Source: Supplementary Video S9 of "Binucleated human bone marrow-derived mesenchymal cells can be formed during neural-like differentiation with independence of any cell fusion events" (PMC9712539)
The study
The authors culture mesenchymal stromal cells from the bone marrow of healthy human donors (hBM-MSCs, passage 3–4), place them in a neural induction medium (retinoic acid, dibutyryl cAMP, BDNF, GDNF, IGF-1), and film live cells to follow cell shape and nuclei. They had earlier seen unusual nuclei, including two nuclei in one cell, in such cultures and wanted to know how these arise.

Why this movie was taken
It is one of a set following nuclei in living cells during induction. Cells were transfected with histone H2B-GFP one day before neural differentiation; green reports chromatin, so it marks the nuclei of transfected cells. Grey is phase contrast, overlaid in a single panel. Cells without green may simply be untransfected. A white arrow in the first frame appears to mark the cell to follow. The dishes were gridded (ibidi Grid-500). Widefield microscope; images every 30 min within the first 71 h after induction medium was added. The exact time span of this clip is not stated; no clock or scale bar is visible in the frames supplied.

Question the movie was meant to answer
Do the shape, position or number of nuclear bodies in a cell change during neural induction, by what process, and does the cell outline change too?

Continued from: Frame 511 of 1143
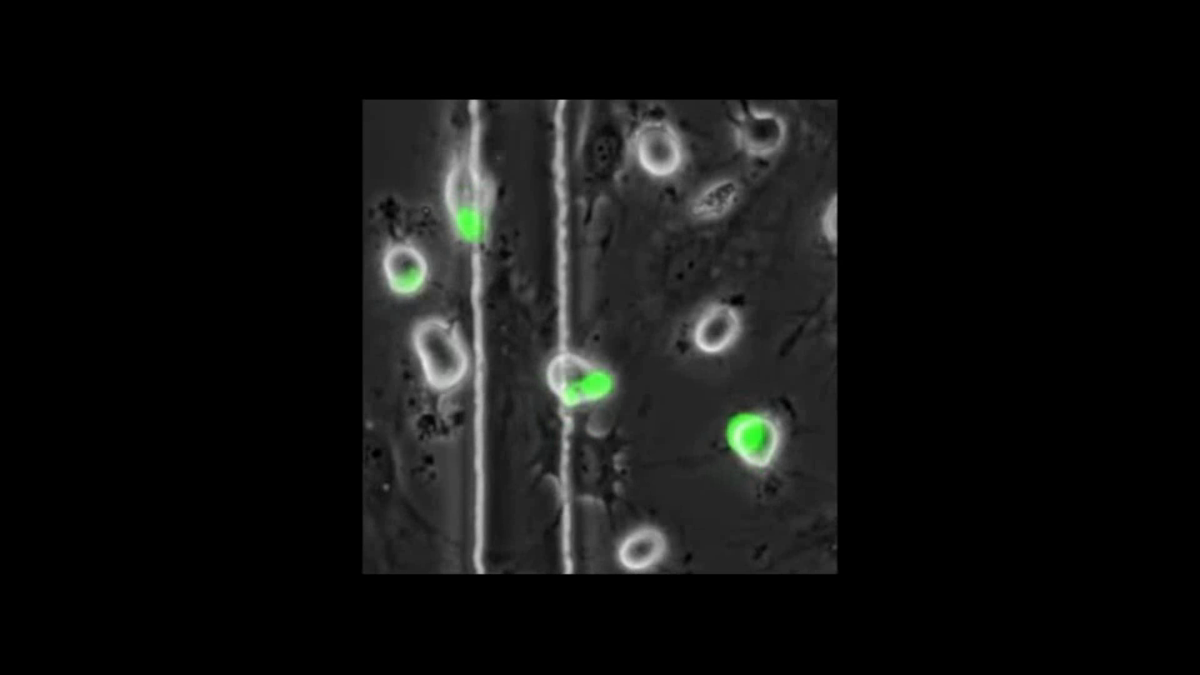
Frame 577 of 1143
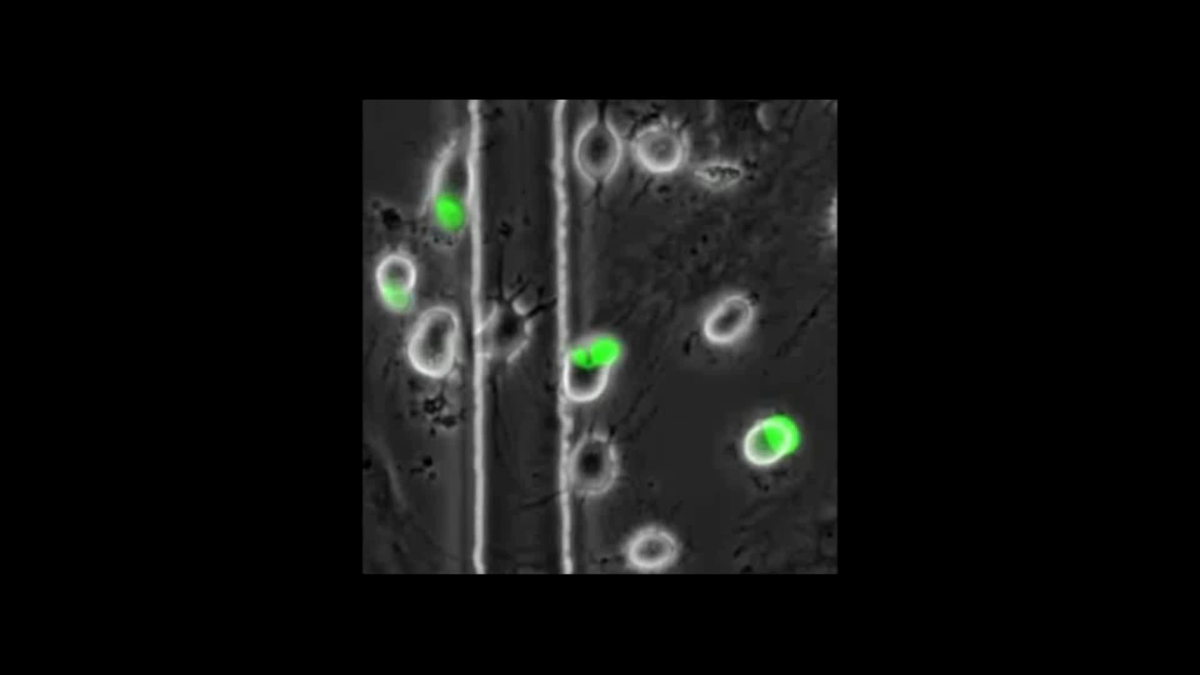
Several unlabelled cells now take on neuron-like shapes by retraction rather than outgrowth. The flat cell between the ridges draws in steadily until a compact body remains with tapered, branched arms, and the flat cell at the top becomes a bipolar spindle. The arms mostly occupy ground the spread cell had covered, so they are probably strands left at persisting adhesions. The cell below the arrowed one also contracts, while the top-right teardrop flattens almost out of view.

The arrowed cell's nucleus stays two-lobed, its cleft visible on and off, then late and quickly swings to the cell's end as a deep V joined by a narrow bridge. The notch faces the cell centre, suggesting local constriction or pressure, still without division.

The left-margin nucleus runs most of the way round its rounded cell in one sense, then reverses and runs back, repeatedly bulging past the rim. A change of sense within half an hour suggests that the driving force can switch sides, as motors or cortical tension might. The brightest nucleus fills its sphere again, then returns to a cap, supporting the face-on reading. The upper-left cell's spreading aborts: it rounds off the ridge, then elongates again.

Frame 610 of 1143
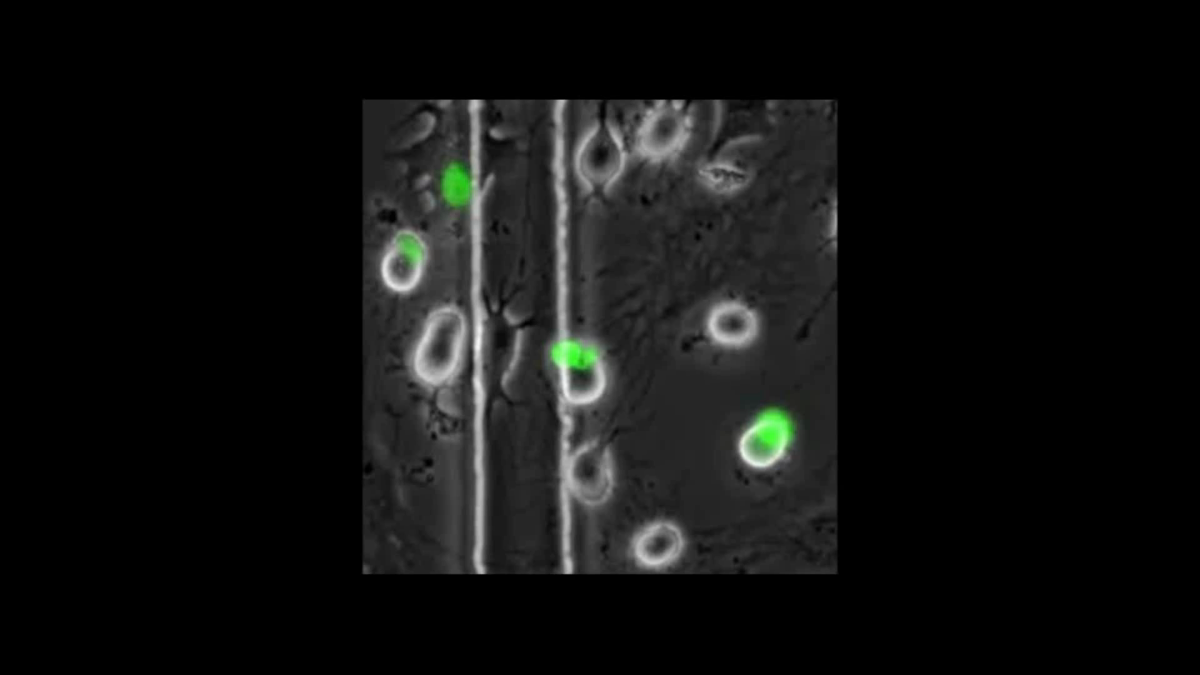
The arrowed cell turns its nucleus over without dividing. Its larger lobe begins on the side away from the ridge, slides across the smaller one until the two overlap, then quickly emerges on the ridge side with the smaller lobe opposite. The lobes stay joined and remain at the same cell pole, so the nucleus or the whole cell probably spins about its long axis, driven by cortical actin flow or microtubule motors. The left-margin nucleus likewise swings from one end of its rounded cell to the other, and the brightest nucleus passes through another face-on view between opposite caps.

The upper-left cell now succeeds in respreading: its thick rim fades, it reaches across the ridge, and its nucleus enlarges and dims slightly, consistent with flattening under restored actin tension.

The branched cell between the ridges narrows and rearranges its arms, with a forked process appearing at its lower end, from outgrowth or further retraction of its skirt. The cell below the arrowed one sharpens into a teardrop.

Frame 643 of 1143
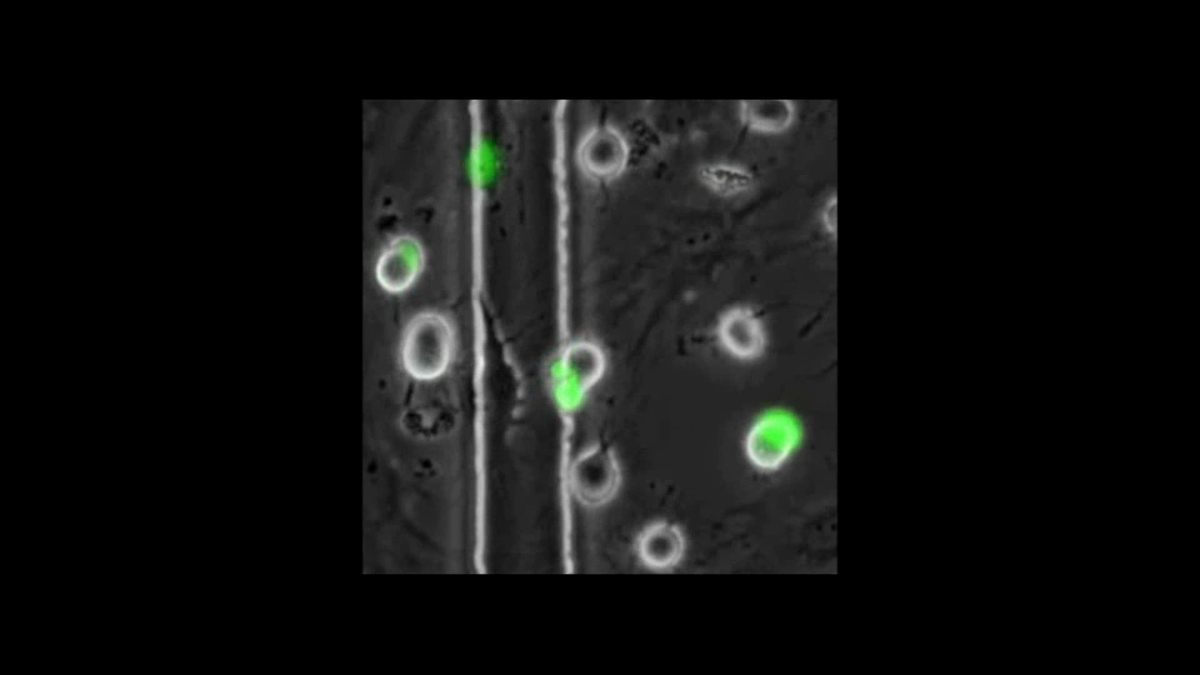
The arrowed cell's nucleus now orbits the cell body rather than turning over at one pole, and it still does not divide. Its two lobes sweep progressively from the top of the cell, across the ridge side, to the lower flank, about 125° in some 2.5 h, with the larger lobe leading and the smaller one joined behind it. Asymmetric cortical actomyosin flow or microtubule motors could drive this. Rolling of the whole cell is not excluded, although a later study of such cells saw nuclei shift while the cell's processes stayed still (PMC10848534). The left-margin nucleus travels in the same sense but faster, completing nearly a full circuit as a single body, whereas the brightest nucleus keeps to one pole, so the motion is not culture-wide drift.

In the respread upper-left cell, the smooth oval nucleus crosses onto the ridge, consistent with migration on renewed adhesions. The branched cell beside it merges its radiating arms into one long taper while its lower end broadens, so these arms are remodelled rather than kept as stable neurites. The teardrop at the top rounds up, leaving thin strands.

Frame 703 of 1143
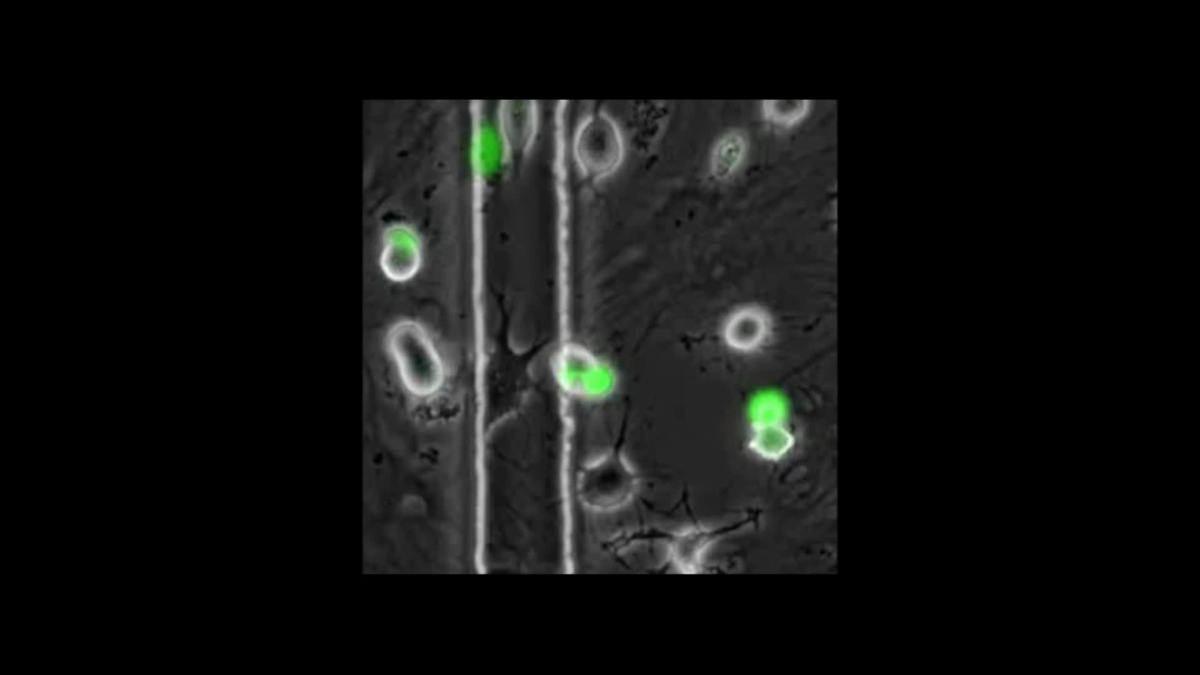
Some rounded cells now build processes outward, so my earlier emphasis on retraction does not cover every neuron-like shape here. The unlabelled cell at the bottom puts out thin radial extensions that lengthen and branch while its body stays round, then quickly becomes angular with two long, branched arms. Local actin protrusion, later stabilised by microtubules, is plausible, but the shape alone does not show neuronal identity. The cell below the arrowed one also extends its process and spreads, while the branched cell between the ridges regains a broad, webbed body.

The arrowed cell's nucleus slowly continues its orbit from the lower flank to the side away from the ridge, its lobes still joined across a cleft. The left-margin nucleus completes another circuit in the same sense, so the turning is sustained.

The brightest nucleus remains a cap until late, then abruptly becomes a large sphere necked to a smaller signal inside an angular cell body. Constriction of one nucleus fits best, with no chromosome separation seen, though glare may exaggerate the inner part.

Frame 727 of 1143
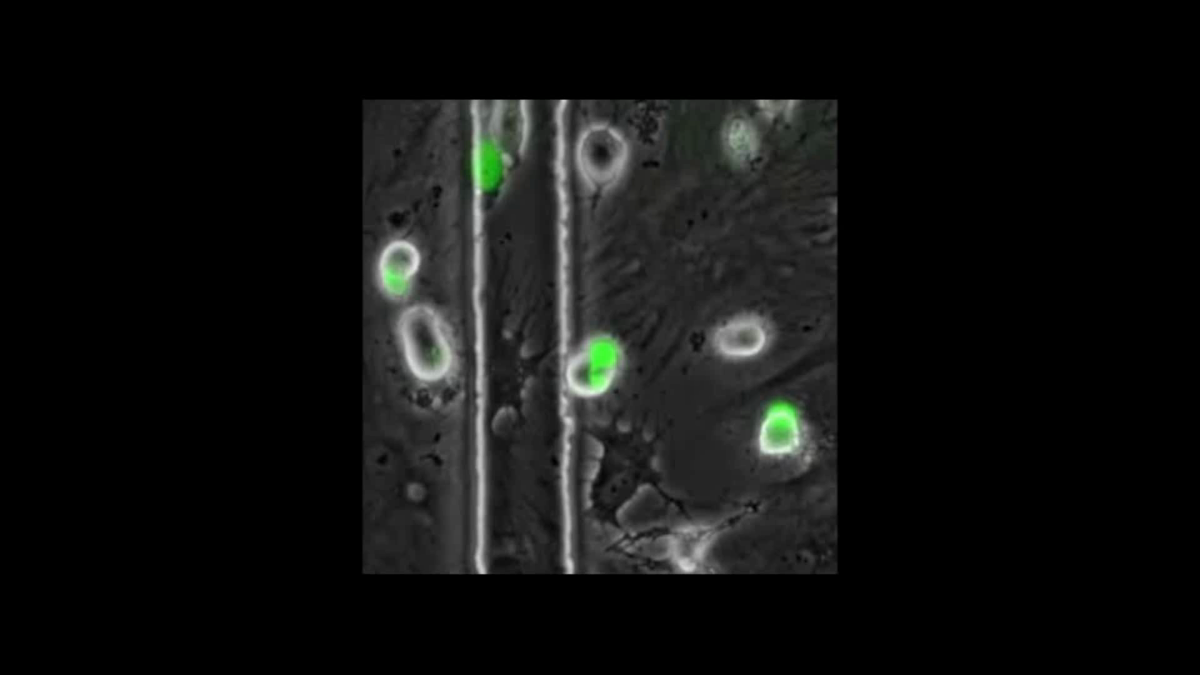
Counting from where its lobes sat at the top of the cell about 9 h earlier, the arrowed cell's nucleus completes roughly a full orbit without dividing. Its larger lobe swings from the side away from the ridge to the top of the cell, with the smaller lobe following and still joined across a narrow cleft. The left-margin nucleus again turns in the same sense, from the top of its cell round to the bottom, keeping a pace of about one turn in 3 h. Lobes and notch turn together, so the nucleus moves as one body, carried by microtubule motors, cortical flow or rolling of the cell.

The brightest nucleus reverses its extreme neck: the outer sphere quickly shrinks to a cap continuous with the inner signal, which supports temporary constriction of one nucleus. Its cell, however, keeps a hard, bright, flat-bottomed outline with a small vesicle beside it, so early death is possible.

The unlabelled cell below the arrowed one flattens fast, exposing its nucleolus-bearing nucleus, then widens more slowly. Its concave, spiked margin suggests an edge pulled taut between new adhesions. Its long process is absorbed into the spreading body, while the bottom cell keeps its lateral arms but loses the upward branch, so processes are selectively remodelled.

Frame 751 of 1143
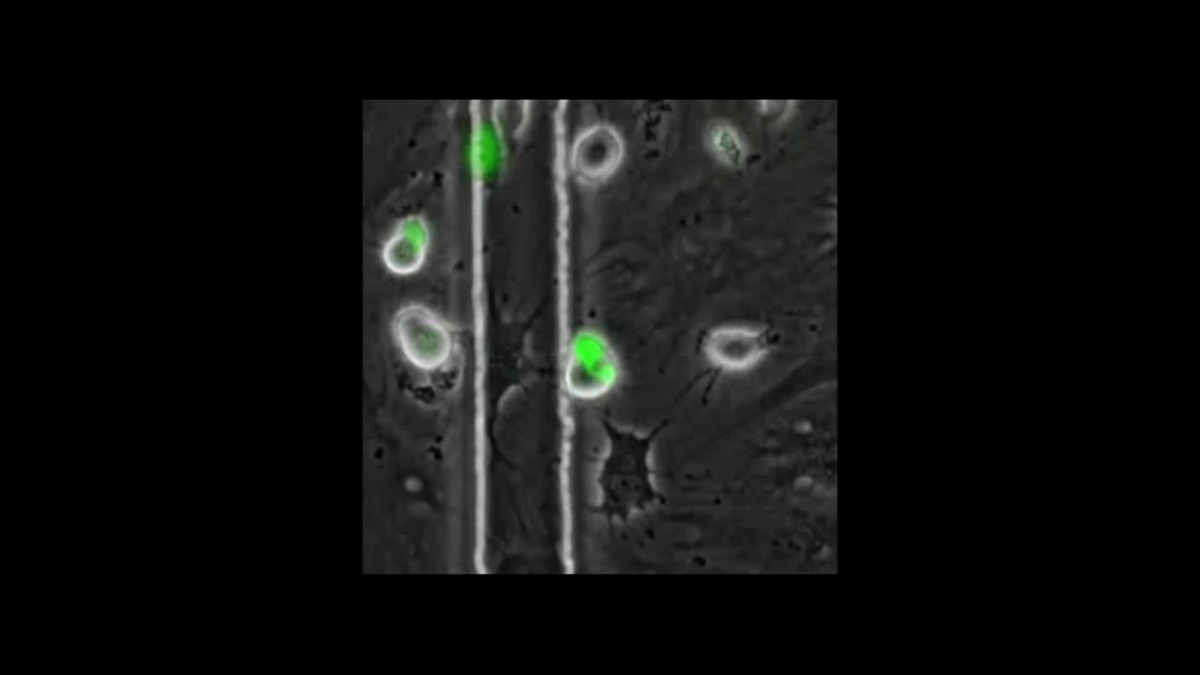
The rounded cell with the brightest nucleus is lost from the dish between one image and the next. Flattening would have left its H2B-GFP nucleus in view, so the cell most likely let go of its last adhesions and floated off, whether alive or dying; rapid lysis is less likely. The branched strands now seen there belong to an unlabelled flat cell with a granular centre, whose edge ruffles and draws back, so they are not simply the lost cell's footprint. Rounding is therefore not always reversible. The bottom cell with branched arms vanishes soon afterwards, leaving only a small dark ring briefly, so its outgrowths were brief too.

The arrowed cell's nucleus keeps turning in its earlier sense, more slowly: the larger lobe swings toward the ridge and the smaller away from it, still joined at a sharp bend. The left-margin nucleus turns the same way, through nearly half a circuit. Neither divides.

The flat cell below the arrowed one narrows and draws out a thin corner process toward the oval cell on the right, which now bears strands pointing back; contact is unproven.

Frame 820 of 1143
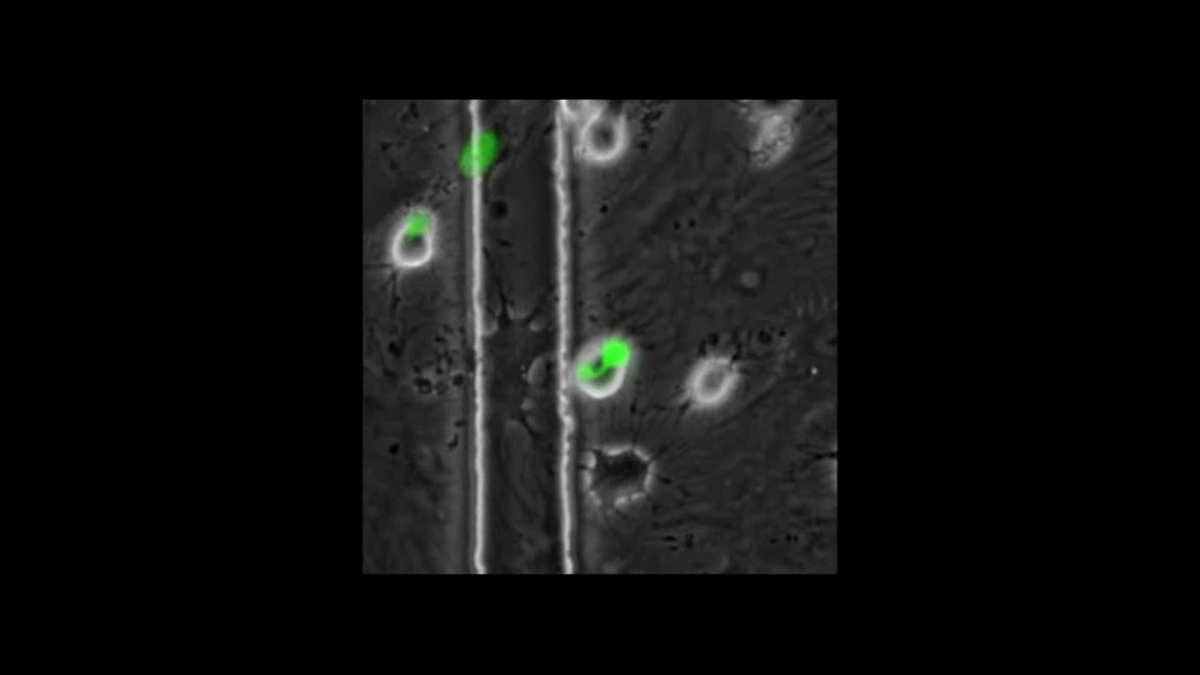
Both circling nuclei stop orbiting, and the arrowed one turns over in place. It stays near the top pole with its lobes unchanged for about 2 h; then, within about an hour, the smaller lobe passes beneath the larger one to the ridge side while the larger shifts away from the ridge. This turns the lobe axis roughly a quarter turn against the earlier sense. The lobes then draw apart, still joined by a thin, curved bridge, so constriction may be deepening. The left-margin nucleus stays at the top pole as a necked cap. Shifting cortical actomyosin asymmetry or renewed attachment could halt the motion. Neither nucleus divides.

The large, faintly labelled round cell below the left-margin one becomes cleft and roughly blebbed between two images. A frayed, many-stranded spindle then lies there with a small, bright round body beside it, and both are gone by the end. Respreading with a shed fragment, death, or division of one cell are all possible; no chromosomes are resolved.

The flat cell below the arrowed one contracts further and redirects its thin process, while its oval neighbour rounds and briefly extends a thicker one. Neither process persists, arguing against stable neurites here. The upper-left nucleus remains a smooth oval, consistent with its cell staying spread.

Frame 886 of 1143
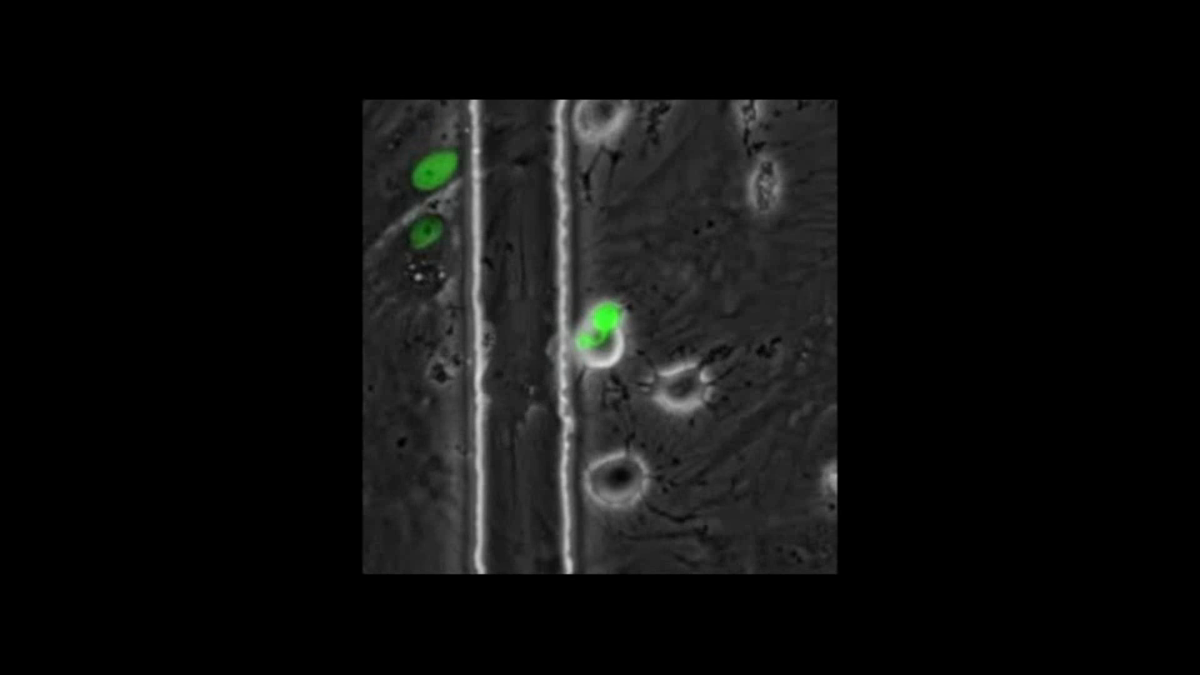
The left-margin cell respreads for a second time, and its nucleus recovers a smooth outline. It first sends out radial strands while still round, then flattens quickly through a skirted stage into a thin sheet. The necked chromatin cap becomes a smooth, dimmer oval with a dark, probably nucleolar spot, beside a granular cell centre. The oval covers only about 60% of the area it had before rounding, so shape returns sooner than size; in mouse stromal cells nuclear area rises with cell spreading (PMC4177564). Re-formed adhesions and actin tension probably flatten and re-anchor the nucleus. The upper-left nucleus moves off the ridge and turns to lie near it, but a cell edge runs between them, so these are neighbours, not one binucleate cell.

The arrowed cell stays rounded and creeps about half its own diameter along the ridge, its nucleus at the leading end and its two lobes still joined by a curved bridge. Orbiting has stopped, apart from a brief tilt, and nothing divides.

The flat cell below it steadily rounds up, leaving thin strands, while its neighbour spreads slightly late on. The top round cell ends with forked processes, which may be outgrowths or retraction strands.

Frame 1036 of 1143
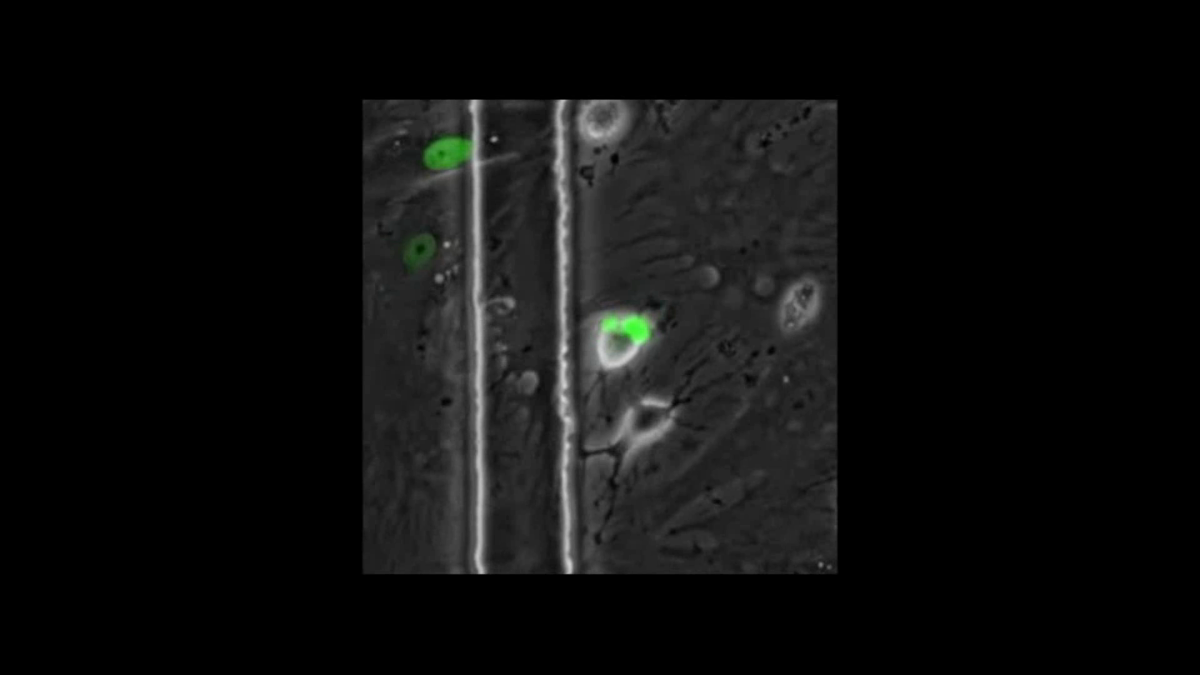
The arrowed cell now moves off the ridge, about half its own diameter, with the larger lobe leading and thin strands trailing from the opposite end; the nucleus-first arrangement looks polarised rather than random. The lobes settle side by side, flanking the cell centre, and spread apart until only a thin bridge joins them. The bridge stays continuous in every image, so completed separation is not shown.

Outgrowth is now clear in one unlabelled cell, again without lasting. The oval neighbour shifts downward while round, then quickly sends branched arms in several directions, some well beyond its former outline. It reorganises into a bipolar spindle with two long processes, then into a shorter body with several arms. Actin protrusion followed by microtubule entry could build such arms, but their turnover shows unstable polarity. The round cell below instead shrinks abruptly to a bright, lumpy body and later vanishes, so death with detachment is likely. The top cell soon loses its forked processes and stays round.

The two left-hand nuclei move apart, confirming separate cells. The lower one loses about half its signal while the upper loses little, so bleaching alone cannot explain it; flattening or focus may. Its granular centre shifts from below to beside it, showing that nucleus and organelles still reposition in a spread cell.

